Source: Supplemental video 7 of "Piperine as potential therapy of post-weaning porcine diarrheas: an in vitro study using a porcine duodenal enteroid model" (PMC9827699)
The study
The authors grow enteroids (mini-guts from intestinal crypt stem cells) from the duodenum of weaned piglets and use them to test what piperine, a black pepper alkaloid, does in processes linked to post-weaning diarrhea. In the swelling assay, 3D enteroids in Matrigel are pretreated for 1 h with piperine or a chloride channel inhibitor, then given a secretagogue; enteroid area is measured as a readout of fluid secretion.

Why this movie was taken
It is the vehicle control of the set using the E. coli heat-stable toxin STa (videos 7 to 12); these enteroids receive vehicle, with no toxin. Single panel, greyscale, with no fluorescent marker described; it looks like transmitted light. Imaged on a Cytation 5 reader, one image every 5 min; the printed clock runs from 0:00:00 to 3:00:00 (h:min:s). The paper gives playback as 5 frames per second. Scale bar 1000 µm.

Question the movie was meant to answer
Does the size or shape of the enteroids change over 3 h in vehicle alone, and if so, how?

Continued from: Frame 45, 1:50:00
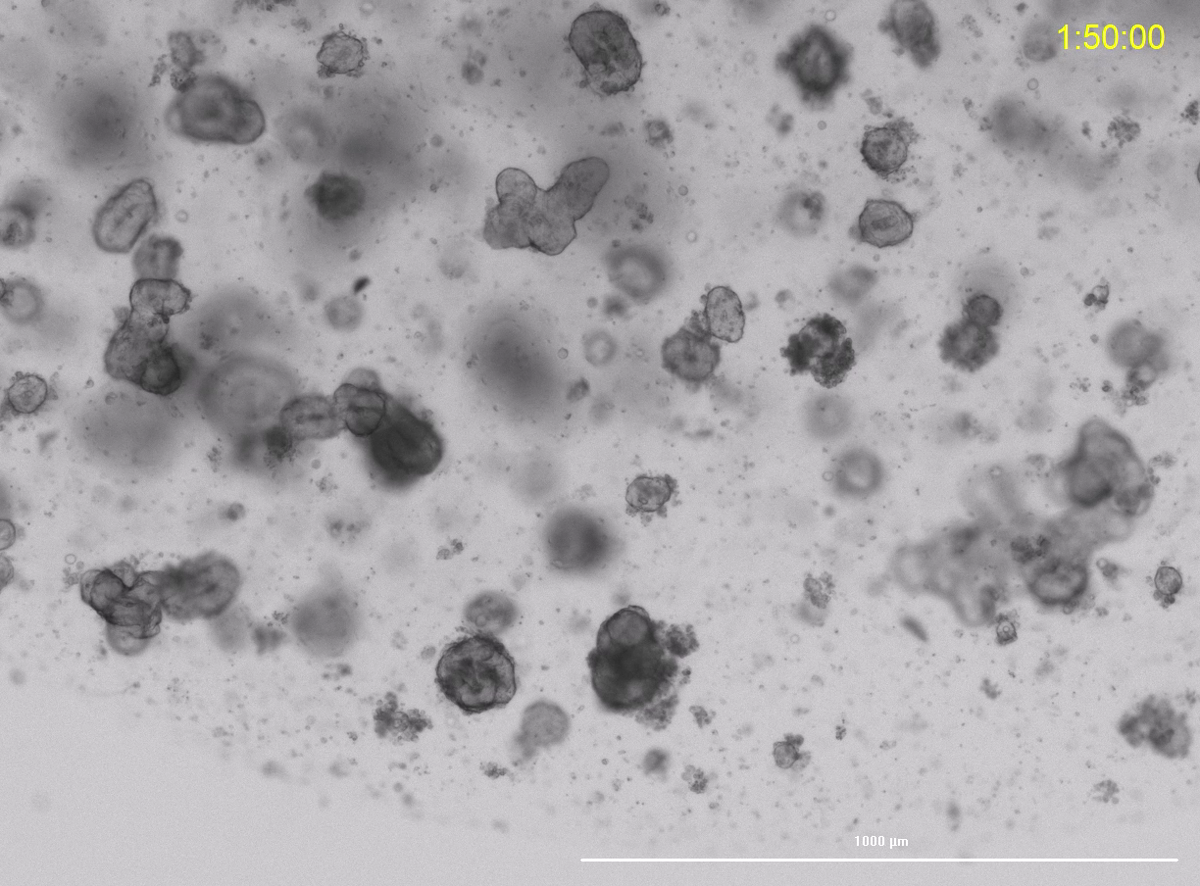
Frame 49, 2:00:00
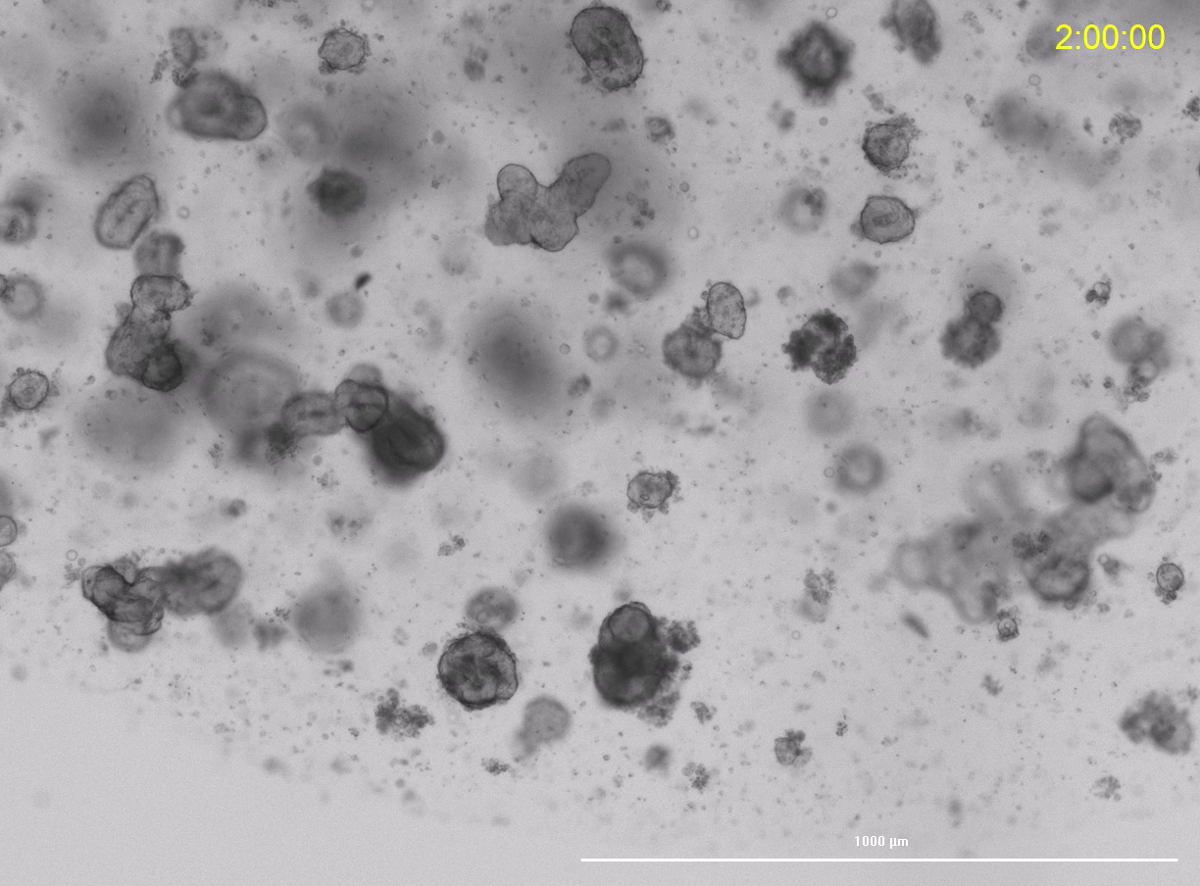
The enteroids reach two hours in vehicle without visible swelling between 1:50 and 2:00, but a slow gain has built up in several of them. Compared with the first half hour, the folded enteroid's area is up by about 2%, the oval one by about 3%, the body of the branched enteroid by about 4–5%, and two small round enteroids by about 5–8%. Rough-edged enteroids have not grown, and the debris around them has not spread, so this is a property of some enteroids rather than of the gel or the image.

Growth and fluid are both possible causes. If crypt cells divide about once a day, tissue volume would rise by roughly 6% in two hours, which is about 4% in area, so growth alone could nearly account for it. In healthy human rectal organoids, CFTR-driven fluid also collects without forskolin [PMC12286166], so a small excess of resting secretion over absorption and leak would fit too.

The slit-like lines in the small cyst over the large dense body and its neighbour have not widened. The large lobed cluster keeps its lobes and bays, and its slight displacement is shared by nearby cysts and debris, so it is not migrating or extending a bud.

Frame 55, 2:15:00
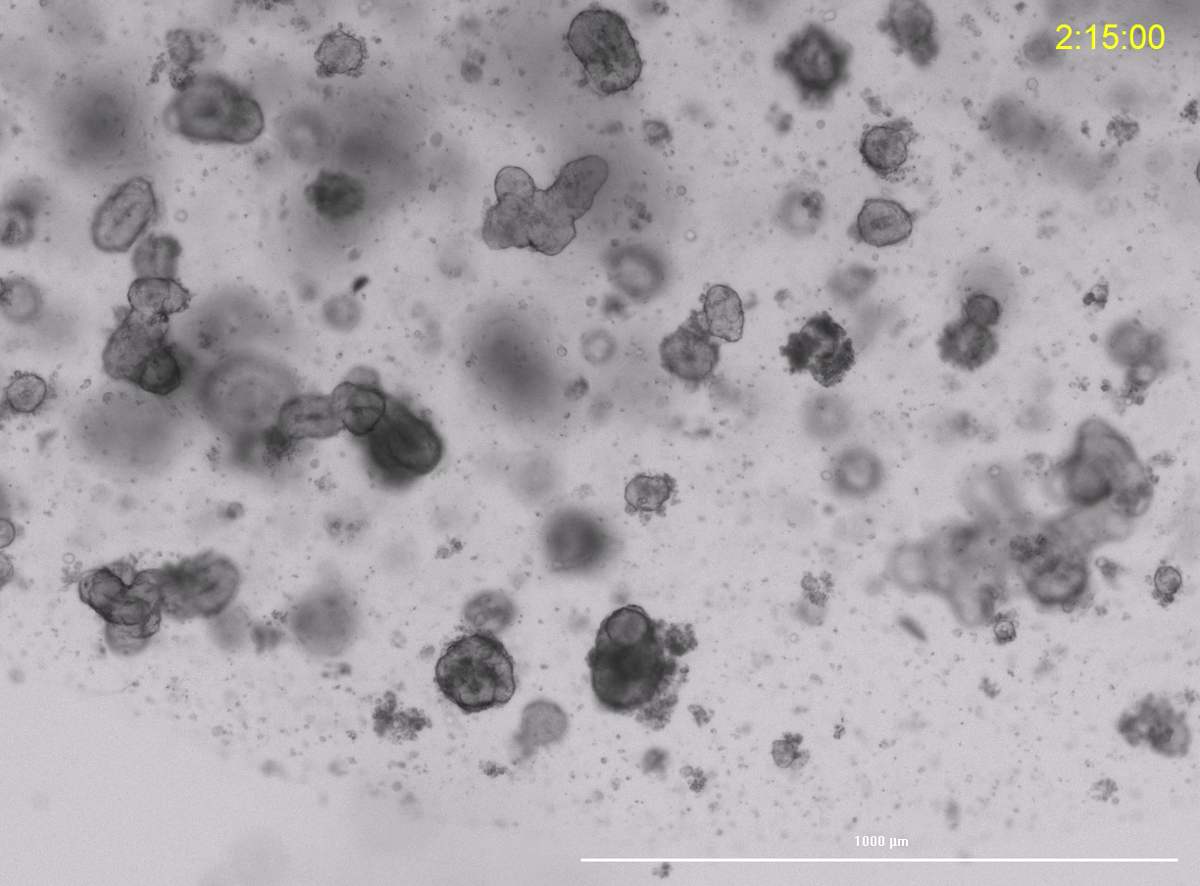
The enteroids show no common swelling between 2:00 and 2:15 in vehicle, so resting secretion by the duodenal epithelium still only nearly matches or slightly exceeds absorption and leak. The folded enteroid stays about 130 µm across with its folds present, the branched enteroid keeps its clefts, and the slit-like lines in the small cyst over the large dense body and its neighbour have not opened. The oval enteroid is an exception, gaining about 2–3% in area.

The dark, knobbly cluster begins to rearrange after two steady hours. Its upper knob changes from rounded to pointed and the pale gap beside it becomes more open, while the cluster as a whole does not grow. Since neighbours stay equally sharp, its cells or lobes are probably shifting against each other, either by wall movement or as loosely attached tissue gives way.

The lack of shrinkage adds a point: if evaporation were steadily concentrating the medium, water would be expected to leave cells and lumens, yet no general contraction is visible. Any osmotic drift is therefore probably small.

A loose fragment appears in the clear area beyond the crowded gel by 2:15. It probably drifted in, since no visible enteroid has clearly shed it.

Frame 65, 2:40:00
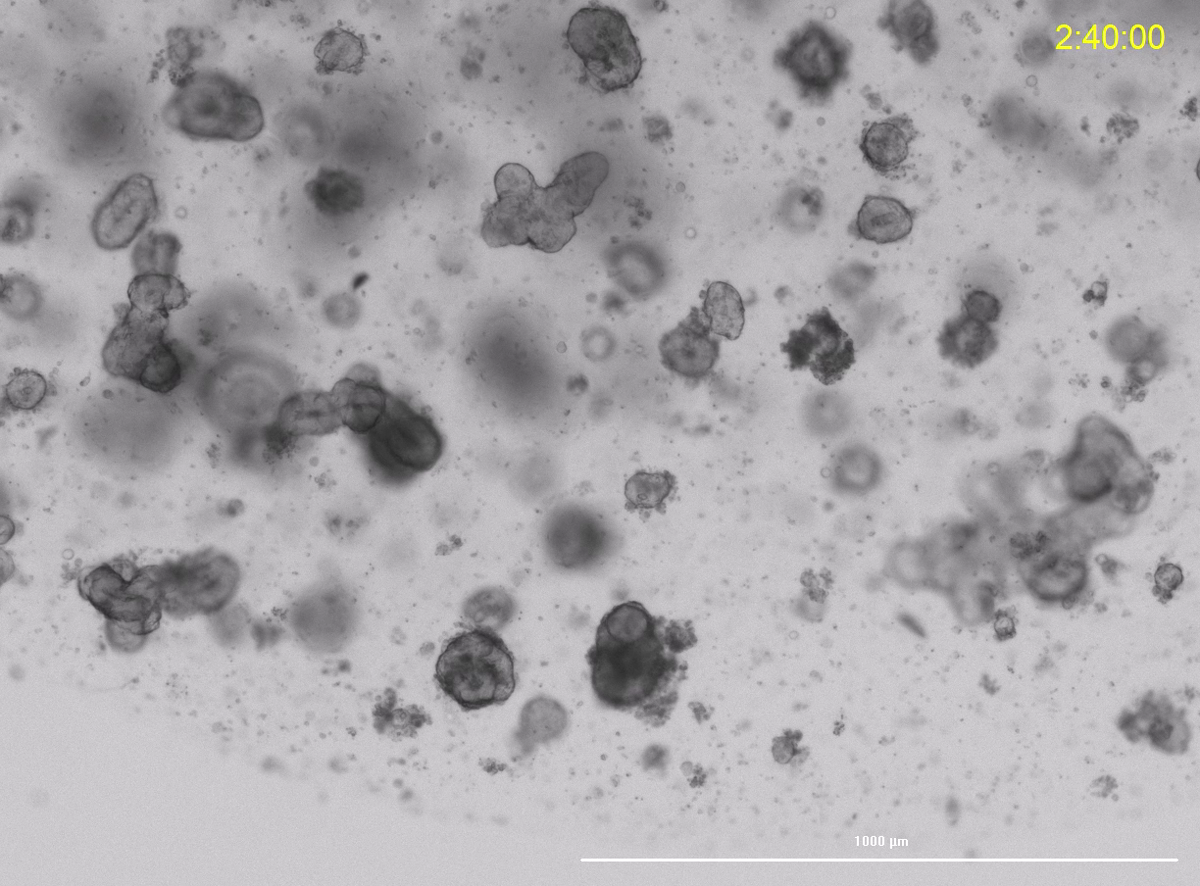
The dark, knobbly cluster completes the main reshaping of this interval: its upper knob becomes sharply pointed and a pale, curved gap opens between its parts by about 2:30, then changes little to 2:40. Its overall extent stays the same, so this is rearrangement within the cluster rather than swelling. Cells pulling apart, a lobe turning, or a small cavity opening could all produce it.

The other enteroids change slowly. The oval one lengthens slightly and the folded one gains about 2–3% in area over these 25 minutes, still close to 130 µm across and with its folds present. That is a small excess of fluid entry or of growth, far short of filling. The branched enteroid keeps its clefts, the pale compartment of the dense enteroid is no wider, and the slit-like lines in the small cyst over the large dense body and its neighbour stay closed. Neighbours keep their spacing through a small common shift, and the rough-edged enteroids keep their attached fragments.

The loose fragment beyond the crowded gel is gone by 2:20, which supports the earlier reading that it was drifting free in the medium rather than being shed by a nearby enteroid.

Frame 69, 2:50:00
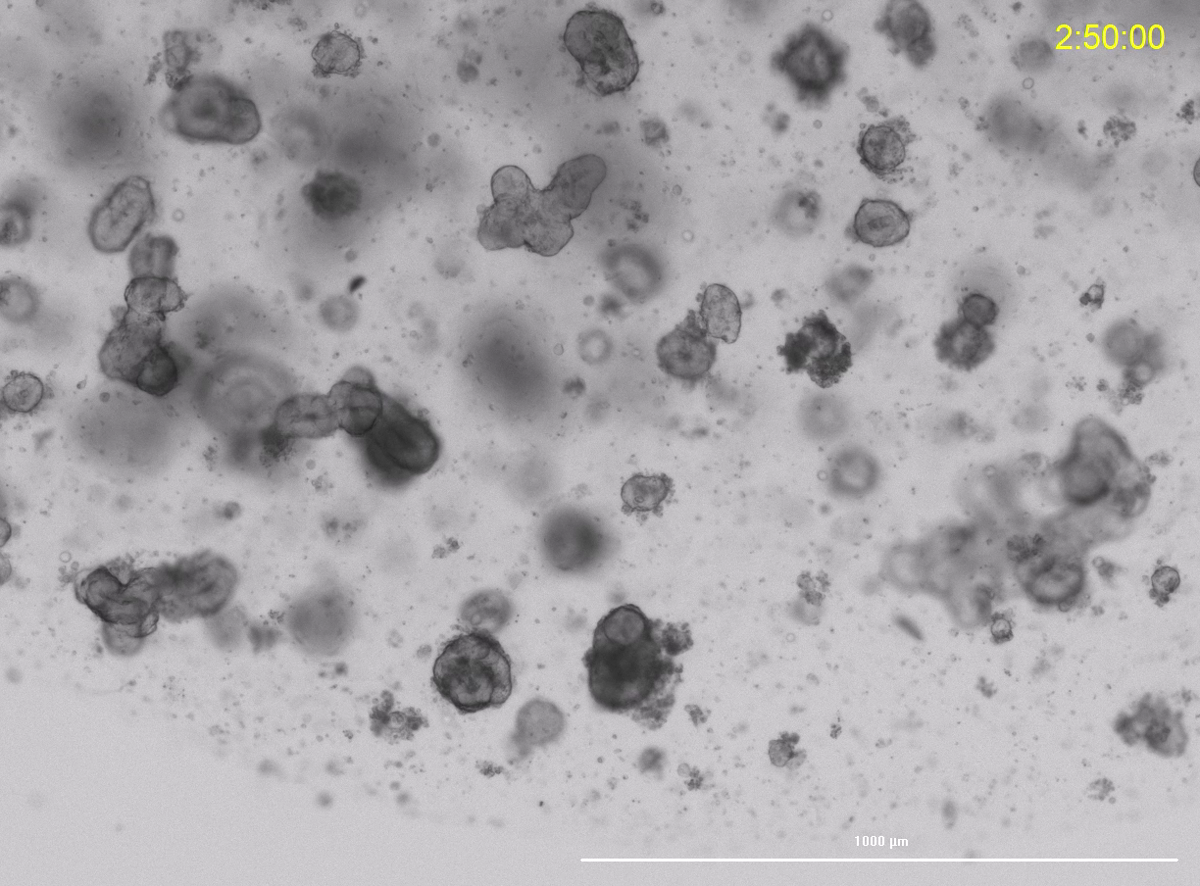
The enteroids show no visible swelling or collapse between 2:40 and 2:50 in vehicle; any change within these ten minutes is at the limit of what their outlines resolve. The folded enteroid keeps its folds and is only about 5% larger in area than in the first half hour, the branched enteroid keeps its clefts, and the pale compartment of the dense enteroid is no wider. The slit-like lines in the small cyst over the large dense body and its neighbour remain narrow, and the dark, knobbly cluster holds its new shape. Neighbours and debris share one small shift, so no enteroid is migrating, and the rough-edged ones keep their attached fragments.

Ten minutes from the end, the control's use is becoming clear. Vehicle enteroids drift upward in area by several percent, from growth, a little resting secretion, or both, so an effect of STa should be read only above that drift. Clear swelling with an opening lumen would be hard to put down to handling, growth or osmotic change. The movie does not show that these particular enteroids could respond, because no toxin has been added to drive guanylate cyclase C.

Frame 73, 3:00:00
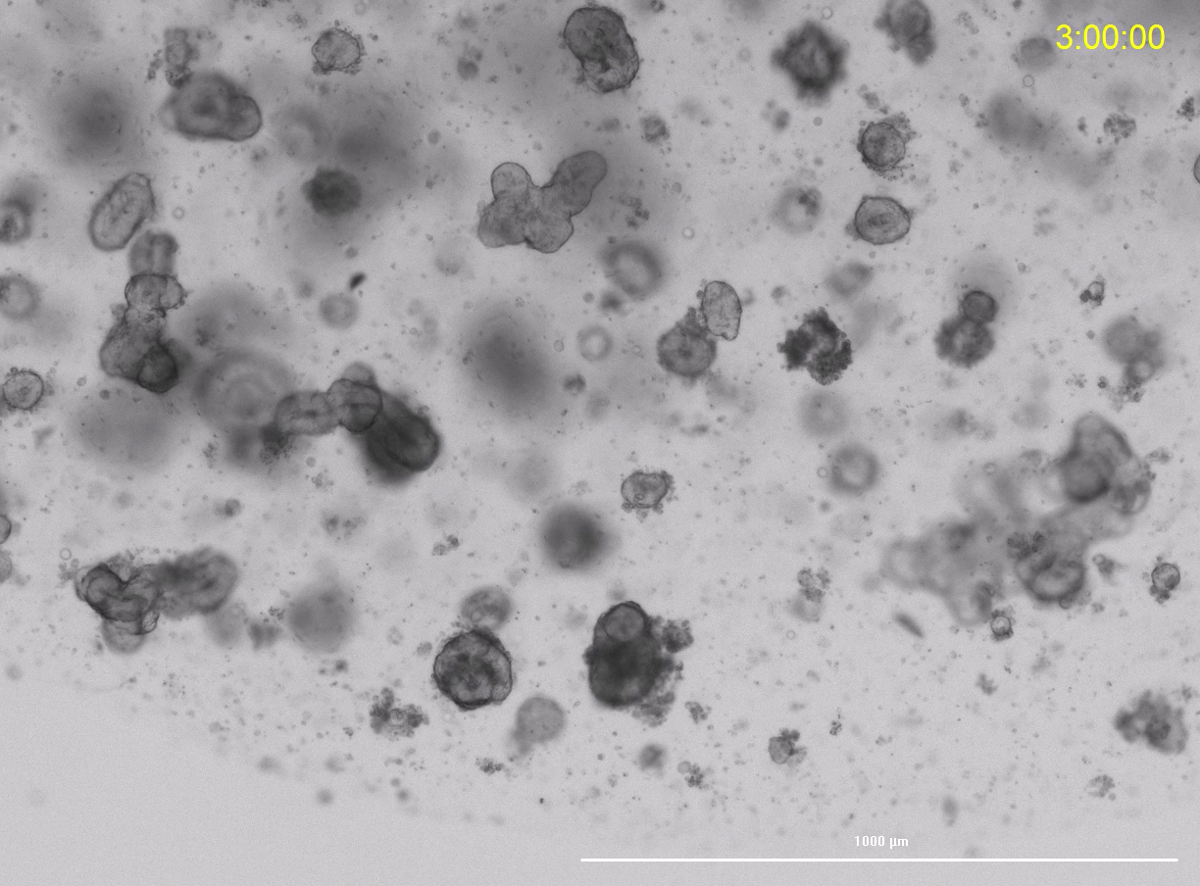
The enteroids finish three hours in vehicle with no visible swelling between 2:50 and 3:00, but several end slightly larger than they began. Relative to the first half hour, the folded enteroid has gained about 5% in area, from roughly 130 to 134 µm in equivalent diameter. The body of the branched enteroid has gained about 8%, and the oval and two small round enteroids about 9–11%. The rough-edged ones have not clearly grown. The branched enteroid keeps its clefts, the folded one its folds, and the slit-like lines in the small cyst over the large dense body and its neighbour remain narrow.

For the movie's question, size changes directionally but little in vehicle alone, and the gain is spread over the whole recording. Cells dividing about once a day would add roughly 6% in area over three hours, so growth may explain much of it, with a small excess of resting secretion over absorption and leak explaining the rest. Size cannot separate them.

Shape changes are local: the oval enteroid is longer, the dark, knobbly cluster has a wider gap, the dense enteroid has lost the cap on its upper lobe, and one cyst near the gel edge has lost its pale centre. They do not share a direction, so they are not a common fluid response.

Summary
Each enteroid is a closed sheet of duodenal epithelium grown from crypt stem cells. In intestinal epithelium generally, chloride loaded by NKCC1 leaves through apical channels such as CFTR. Sodium and water follow, and fluid trapped in the lumen stretches the wall. STa would raise cGMP to drive this, but only vehicle is present. From 0:00:00 to 3:00:00 no enteroid visibly balloons or collapses. Outlines are flat for about the first 50 minutes; then several in-focus enteroids slowly enlarge, reaching about 5% more area in the folded enteroid, 8% in the body of the branched one, and 9–11% in the oval and two small round ones. Two rough-edged enteroids do not clearly grow, and the debris does not spread apart, so magnification is not the cause. Growth, a small excess of resting secretion over absorption and leak, or both would fit; size cannot separate these.

Individual enteroids also remodel. A cyst near the gel edge loses its pale centre between about 0:45 and 1:35, the cap on the dense enteroid's upper lobe flattens from about 0:45 and is gone by the end, and the dark, knobbly cluster rearranges between about 2:00 and 2:30. The common displacement includes debris, so it is not migration.

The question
In vehicle alone, the enteroids change size only slightly over 3 h, and upward: roughly 5–11% in area for the five clearest outlines, about 2–5% for three enteroids followed in the study's other vehicle well. Shape changes are local and share no direction. The control is adequate for large swelling. In the companion STa well, five enteroids gained about 13–42%, with pale lumina opening. In the forskolin well, the fastest cyst doubled its area within 20 min. Those wells hold different enteroids, but they show that this kind of culture can swell, as porcine enteroids do to enterotoxins in other work [PMC8235647]. The smallest STa responses come close to the vehicle drift, so a weak effect needs this control subtracted. Comparing 0:25, 1:35 and 3:00 shows it best, using the folded, branched, oval and small round enteroids. Earlier frames are less detailed, and out-of-focus enteroids cannot be judged.

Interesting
1. Several vehicle enteroids enlarge slowly, mostly after the first 50 minutes. If cells divide about once a day, growth would add about 6% in area over 3 h, close to what is seen. Confidence that they enlarge is moderate to high; the cause is open. A CFTR inhibitor in vehicle alone, with a membrane dye to separate lumen from wall volume, would distinguish fluid from growth.

2. One cyst near the gel edge, about 80 µm across, has a pale centre of roughly 35 µm that shrinks and disappears by 1:35 at nearly constant outer width. Other blurred cysts keep theirs, so a field-wide focus change does not explain it. Its lumen may have closed or filled with cells, or this cyst may have tilted. Confidence in lumen loss is low to moderate. Confocal stacks with a membrane dye would measure lumen volume directly.

3. The dark, knobbly cluster is steady for two hours, then its upper knob becomes pointed and a pale, curved gap widens by about 2:30, without overall growth. Its cells may be pulling apart, a lobe turning, or a cavity opening. Confidence that it rearranges is high; the cause is unknown. Z-stacks with a viability dye and an E-cadherin or actin label would distinguish these.

